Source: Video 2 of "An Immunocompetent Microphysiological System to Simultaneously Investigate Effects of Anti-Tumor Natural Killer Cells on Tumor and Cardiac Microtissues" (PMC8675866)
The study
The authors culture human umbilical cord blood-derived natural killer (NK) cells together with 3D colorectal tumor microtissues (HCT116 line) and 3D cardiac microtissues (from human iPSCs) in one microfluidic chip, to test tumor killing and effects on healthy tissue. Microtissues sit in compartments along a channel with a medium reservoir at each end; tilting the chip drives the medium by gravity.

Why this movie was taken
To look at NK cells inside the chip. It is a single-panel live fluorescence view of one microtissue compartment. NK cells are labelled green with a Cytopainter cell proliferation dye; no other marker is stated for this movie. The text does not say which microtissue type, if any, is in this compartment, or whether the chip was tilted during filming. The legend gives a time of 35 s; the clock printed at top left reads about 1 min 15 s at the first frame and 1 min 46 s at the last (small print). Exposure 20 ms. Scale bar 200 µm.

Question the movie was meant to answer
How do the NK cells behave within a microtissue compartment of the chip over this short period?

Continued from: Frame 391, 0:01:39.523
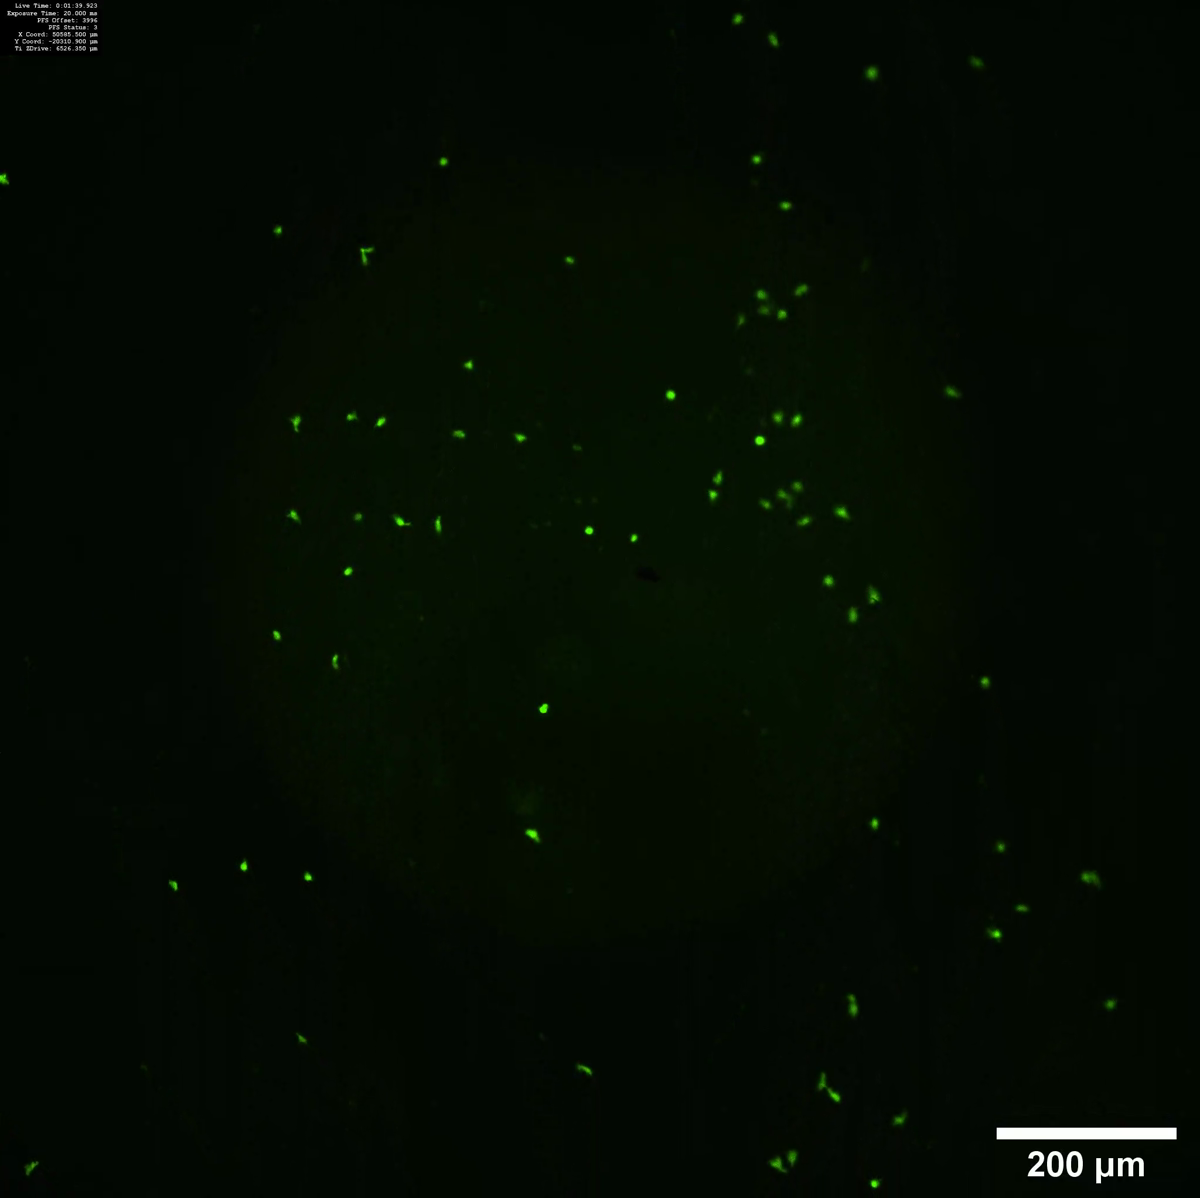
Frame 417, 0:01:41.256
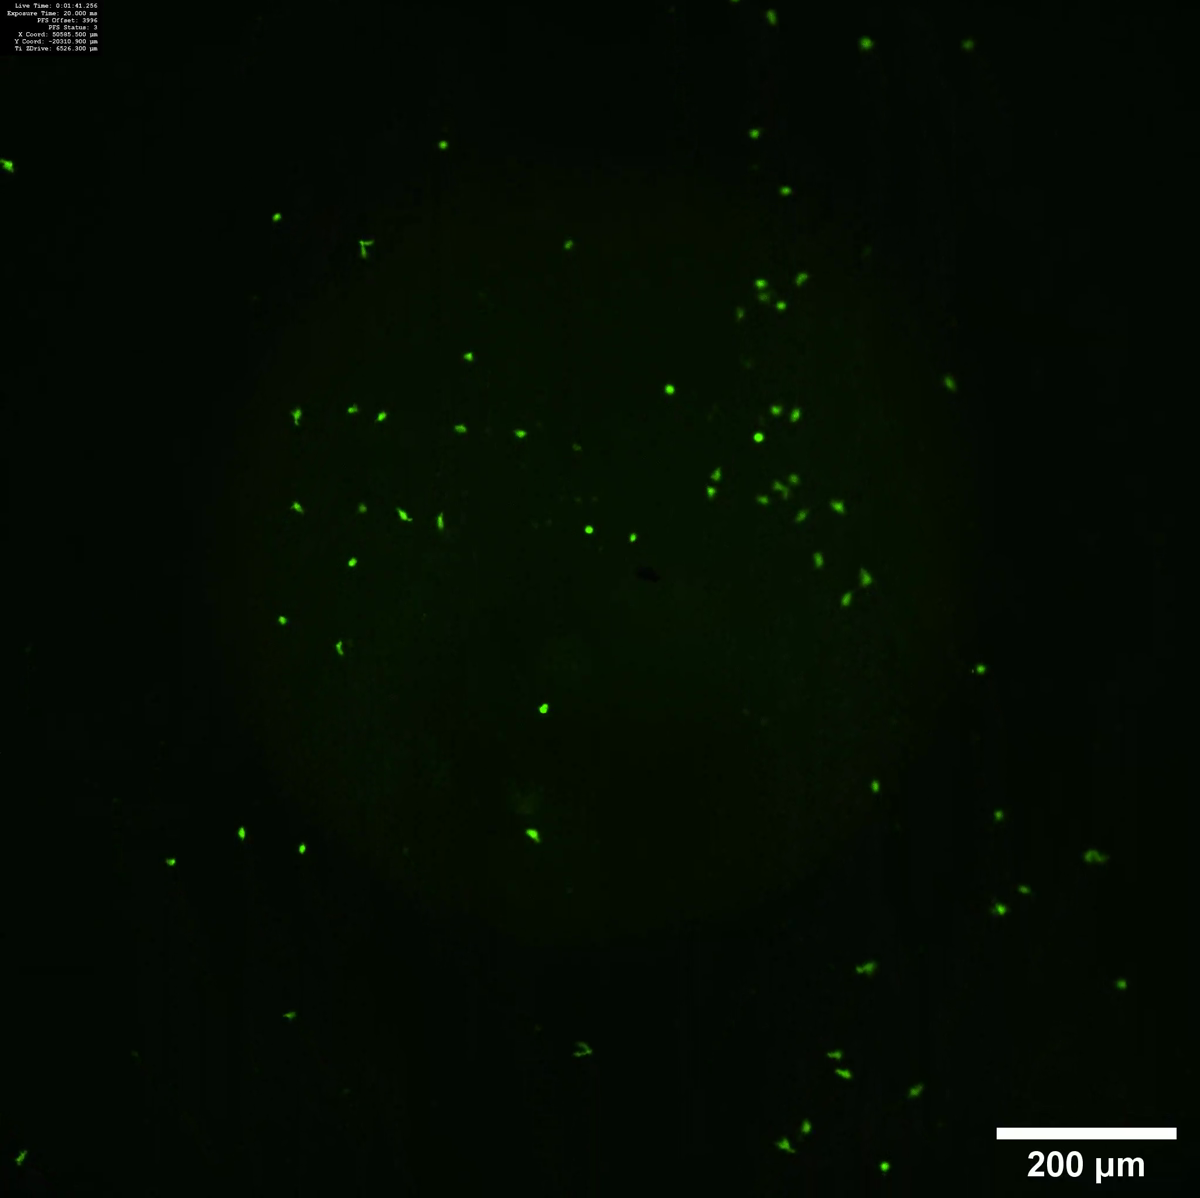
The NK cells remain passive riders in the sheared medium, and rotation again accounts for some of their most striking outline changes. The upstream two-lobed cell or doublet I have been following drifts about 45 µm in roughly 1.6 s. It swings progressively by about a right angle, with its length and lobes mostly kept. In other work, elongated bodies in shear also turn at an uneven rate, so its faster turn now need not mean activity.

Just upstream, two elongated cells lying almost end to end advance about 27–36 µm. Their centres stay about 20 µm apart while their long axes turn and a gap opens between their ends, arguing against a rigid bond. A bent rod also opens into a V, which could be tumbling or reshaping.

In the flank trio, the passing cell's lead grows to about 53 µm. The two upstream cells stay fixed while the innermost pair creeps by about 1 µm, so adhesion versus shelter remains open for the upstream cells alone.

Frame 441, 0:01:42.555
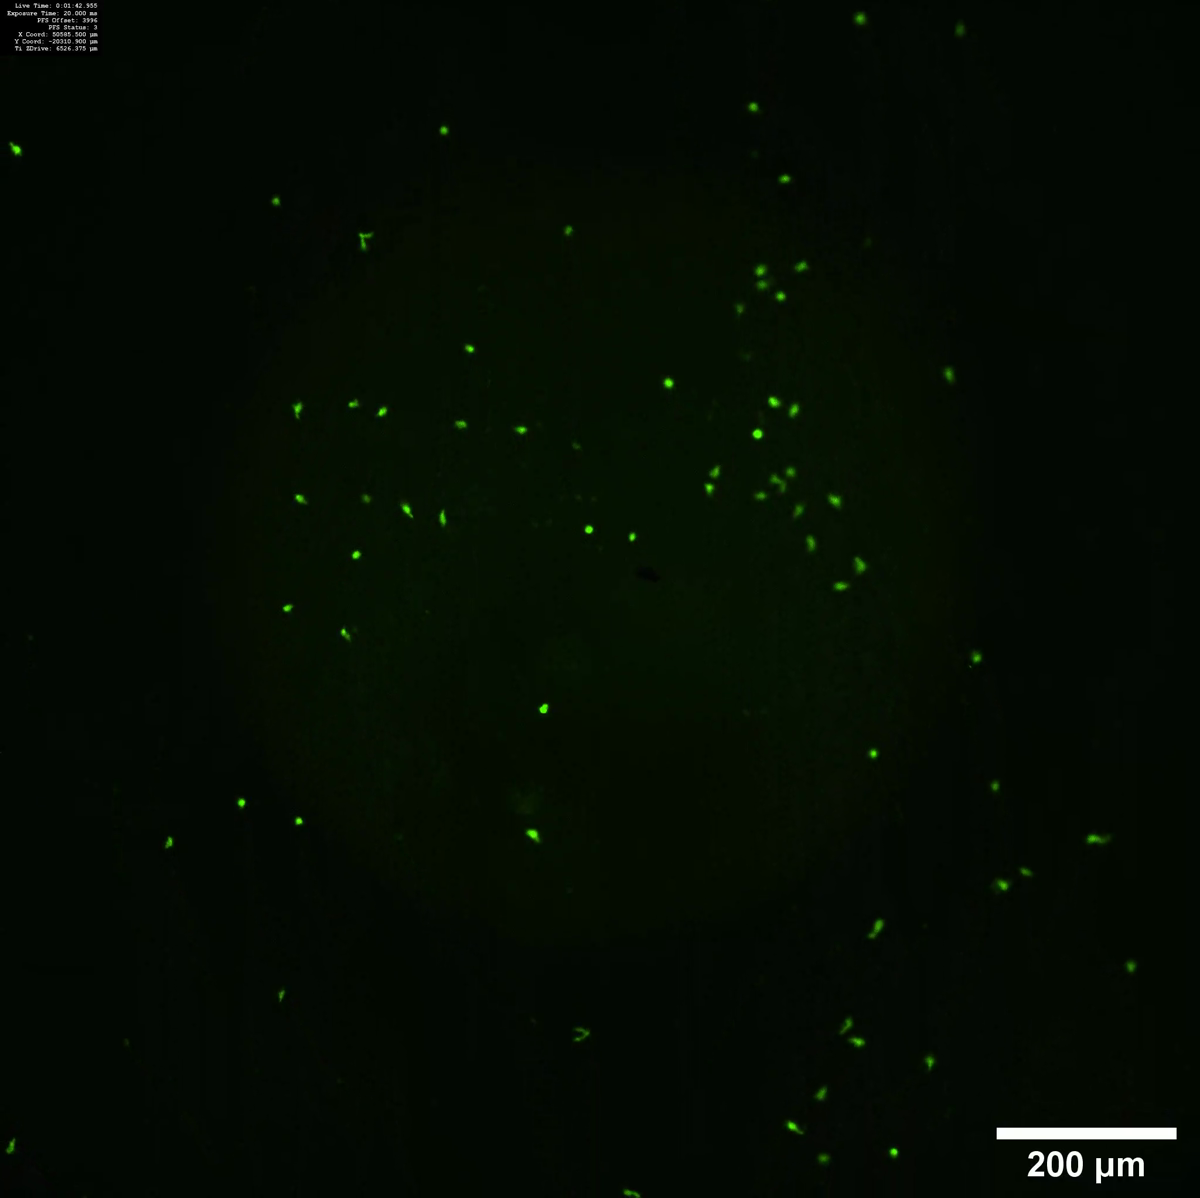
The current now bunches NK cells along one flank, which could help explain the looser gathering there without attraction or clustering. The cell that overtook the flank trio advances about 20 µm, slower than when it passed them, while cells in the gathering ahead make only 5–8 µm. Its gap to the nearest of these shrinks from about 53 to 40 µm. Slow medium should shorten spacing along the path in this way.

Faster upstream cells travel mostly about 30–50 µm in 1.5 s. The two-lobed cell or doublet turns by roughly another 50°, and two elongated cells become round and bright, as if seen end-on. By contrast, a forked cell drifting only about 8 µm keeps its outline. Across some 40 elongated cells, outlines likewise change more the faster the cell is carried, which favours tumbling over active remodelling.

The end-to-end upstream pair stays about 21–23 µm apart while one member swings, again without a rigid link. The two upstream cells remain fixed, and the two innermost creep by about 1 µm or less.

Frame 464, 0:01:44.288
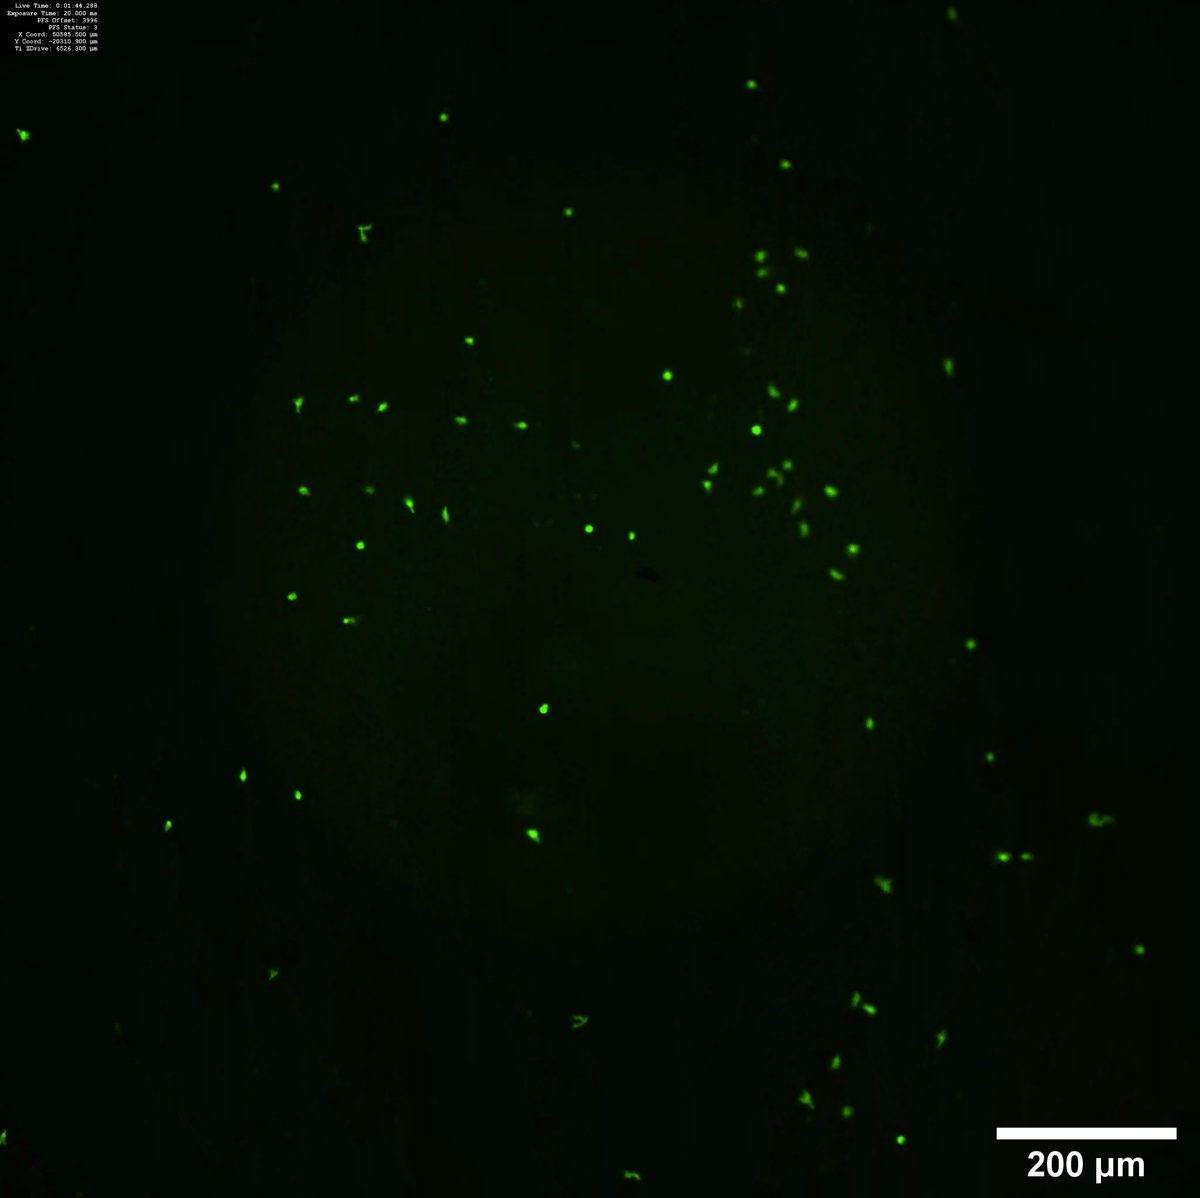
The current keeps bunching NK cells on the flank, and the former leader of the drifting trio has now lost its speed advantage. It and the nearest follower each advance about 19 µm, so its lead stays near 59 µm. The cells just ahead make only 6–12 µm, and its gap to the nearest shrinks from about 38 to 28 µm. A position-dependent current explains this better than one cell being intrinsically faster.

Upstream, a two-lobed cell or doublet drifts about 49 µm while rotating progressively by roughly a right angle. Its apparent shortening fits tilting. The end-to-end pair closes slightly to about 19 µm, and nearby a rear cell draws level with a neighbour about 27 µm away; neither shows capture.

Slow forked and V-shaped cells in the sheltered zone, drifting about 8 µm, hold nearly the same outlines while faster cells turn over. Shape change again follows transport, so no active reshaping is evident here. The two upstream cells remain fixed, and the innermost pair creeps by about 1 µm or less.

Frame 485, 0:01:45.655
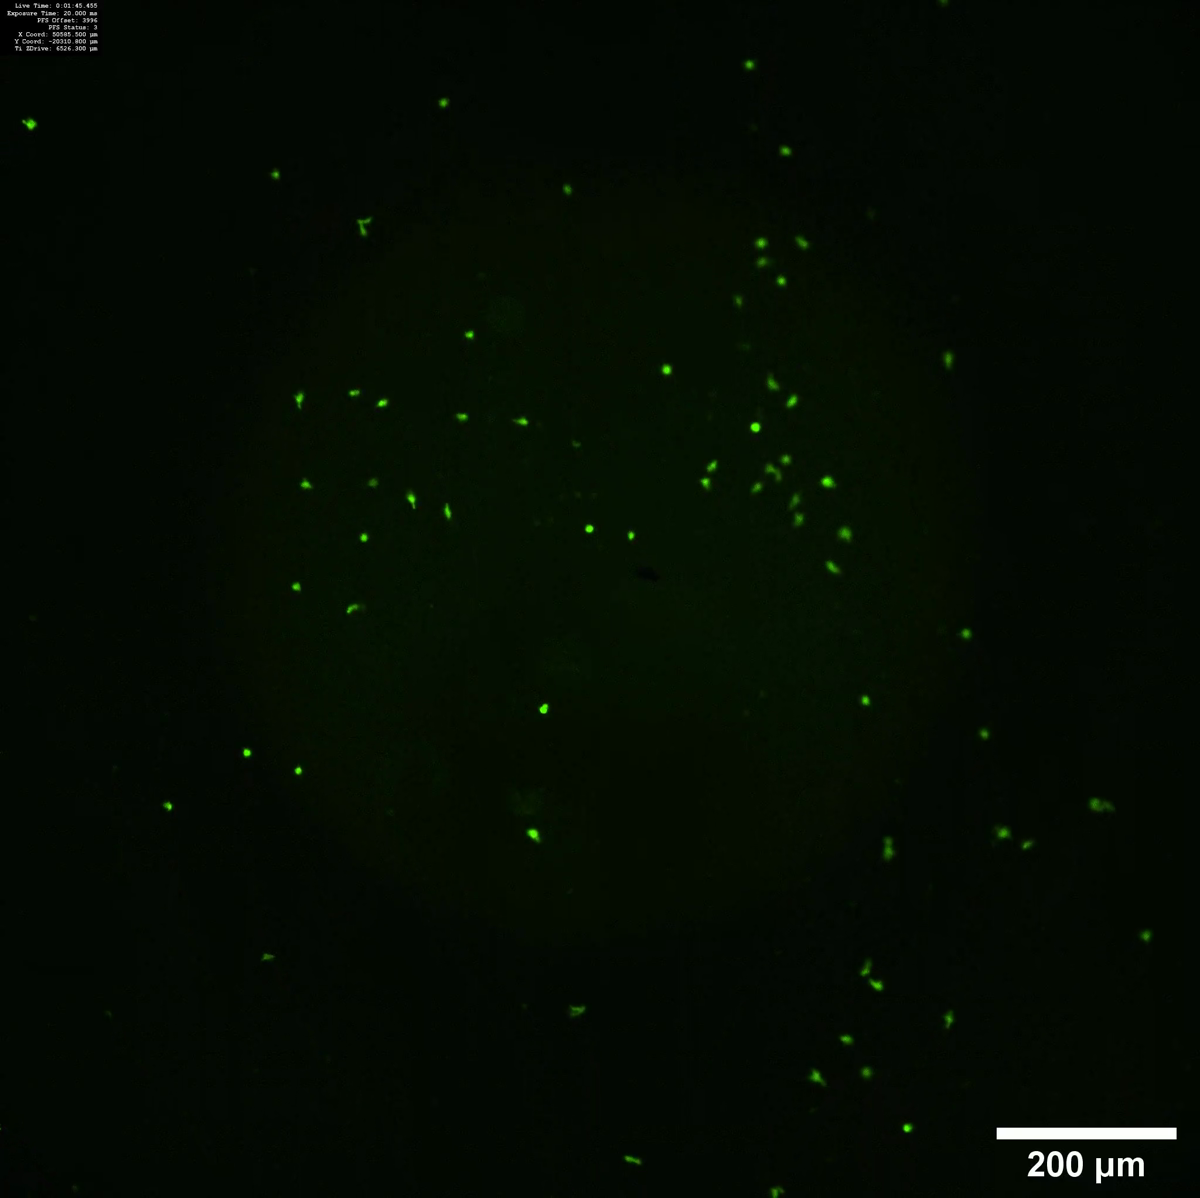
The layered current goes on bunching NK cells along the flank. The former leader of the drifting trio slows to about 13 µm in this step of 1.3 s, while its nearest follower makes about 18 µm. Its lead therefore shrinks from about 59 to 54 µm, and its gap to the slower cell ahead from about 27 to 21 µm.

The upstream cell that had drawn level with its neighbour now passes it, 27 µm against about 14, without capture. In the end-to-end pair, one member shortens to a bright compact body and then lengthens again at a new angle. That reversal within about a second fits a rod turning end-on better than retraction and regrowth. The pair's spacing stays near 20 µm.

The slow forked and V-shaped cells again keep their outlines over about 5–8 µm. The two upstream cells still hold, and the innermost pair creeps by less than 1 µm. Over these 30 s, transport dominates what the NK cells do; target contact or killing cannot be shown with this dye.

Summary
NK cells normally search tissue by crawling and killing on contact. In this movie the medium, probably driven by gravity, moves most of them instead. From 1:15 to about 1:46 a steady, layered current carries dispersed cells past and through the compartment. Sharply focused cells drift at a median of about 8 µm/s, from 1 µm/s or less in the sheltered middle to about 20 µm/s or more outside it. Upstream, the cells part around an area about 550 µm wide that no drifting NK cell enters, then close in slowly behind it. One flank cell slows from about 25 to 10 µm/s as it approaches this slow zone. A round cell leaving it speeds up from about 4 to 12 µm/s. A blurred cell at another height rounds the area at about 80 µm/s, slows to about 35 behind it and exits at nearly 60 by about 1:34. Cells bunch on one flank and overtake one another without capture. Many turn as they drift, best seen at 1:36–1:43.

The two innermost cells creep by about 11 and 22 µm over the whole movie. Only the two upstream cells, inside the avoided area, hold position, within about 4 µm.

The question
The movie answers it partly. It shows clearly that, over 30 s, most NK cells behave as suspended cells whose paths, speeds and spacing follow the current: compare 1:15, 1:25, 1:31, 1:38 and 1:45. The sheltered middle slows them and so should prolong their stay. Two upstream cells are probably attached or lodged, because even the slowest central cells creep while these do not. Crawling is not shown; at NK speeds measured elsewhere [PMC6650390] it would add only about 1–5 µm, easily hidden by drift. An unlabelled microtissue probably sits in the avoided area, but it is inferred, not seen. Target contact, infiltration and killing therefore cannot be judged, and the dye reports neither activation nor death. The cause of the flow also remains unproven.

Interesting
1. The avoided area encloses the two fixed cells and a dimmer patch some 350–400 µm wide; the companion Video S1 gives both microtissue types as about 400 µm. Blurred cells at other heights also go around it, and one speeds up beside it, which favours a solid obstacle over the shape of the floor alone. Confidence is moderate, since a bubble or the compartment's geometry could act alike. Brightfield or a tissue stain, with and without a microtissue, would test it.

2. The slow zone lies downstream of that area, like a lee, and keeps NK cells for longer while faster medium passes at another height. I am confident of the slowing, but not that it helps them find targets. Bead tracking at several heights with tilt recorded would test this, and stepping up the flow or blocking integrins such as LFA-1 would tell whether the two fixed cells adhere.

3. Outlines change most in the cells carried fastest and little in slow ones, and one curled cell passes from ring to C to compact and back to ring. Tumbling therefore explains most shape change. Confidence is fairly high for fast cells. It is lower for one slow forked cell that changes over 30 s from three arms to a right angle, since slow rotation, reshaping or a focus shift of about 4 µm (from the printed drive values) could each do this. Actin markers, with fast 3D imaging in stopped flow, would separate these.

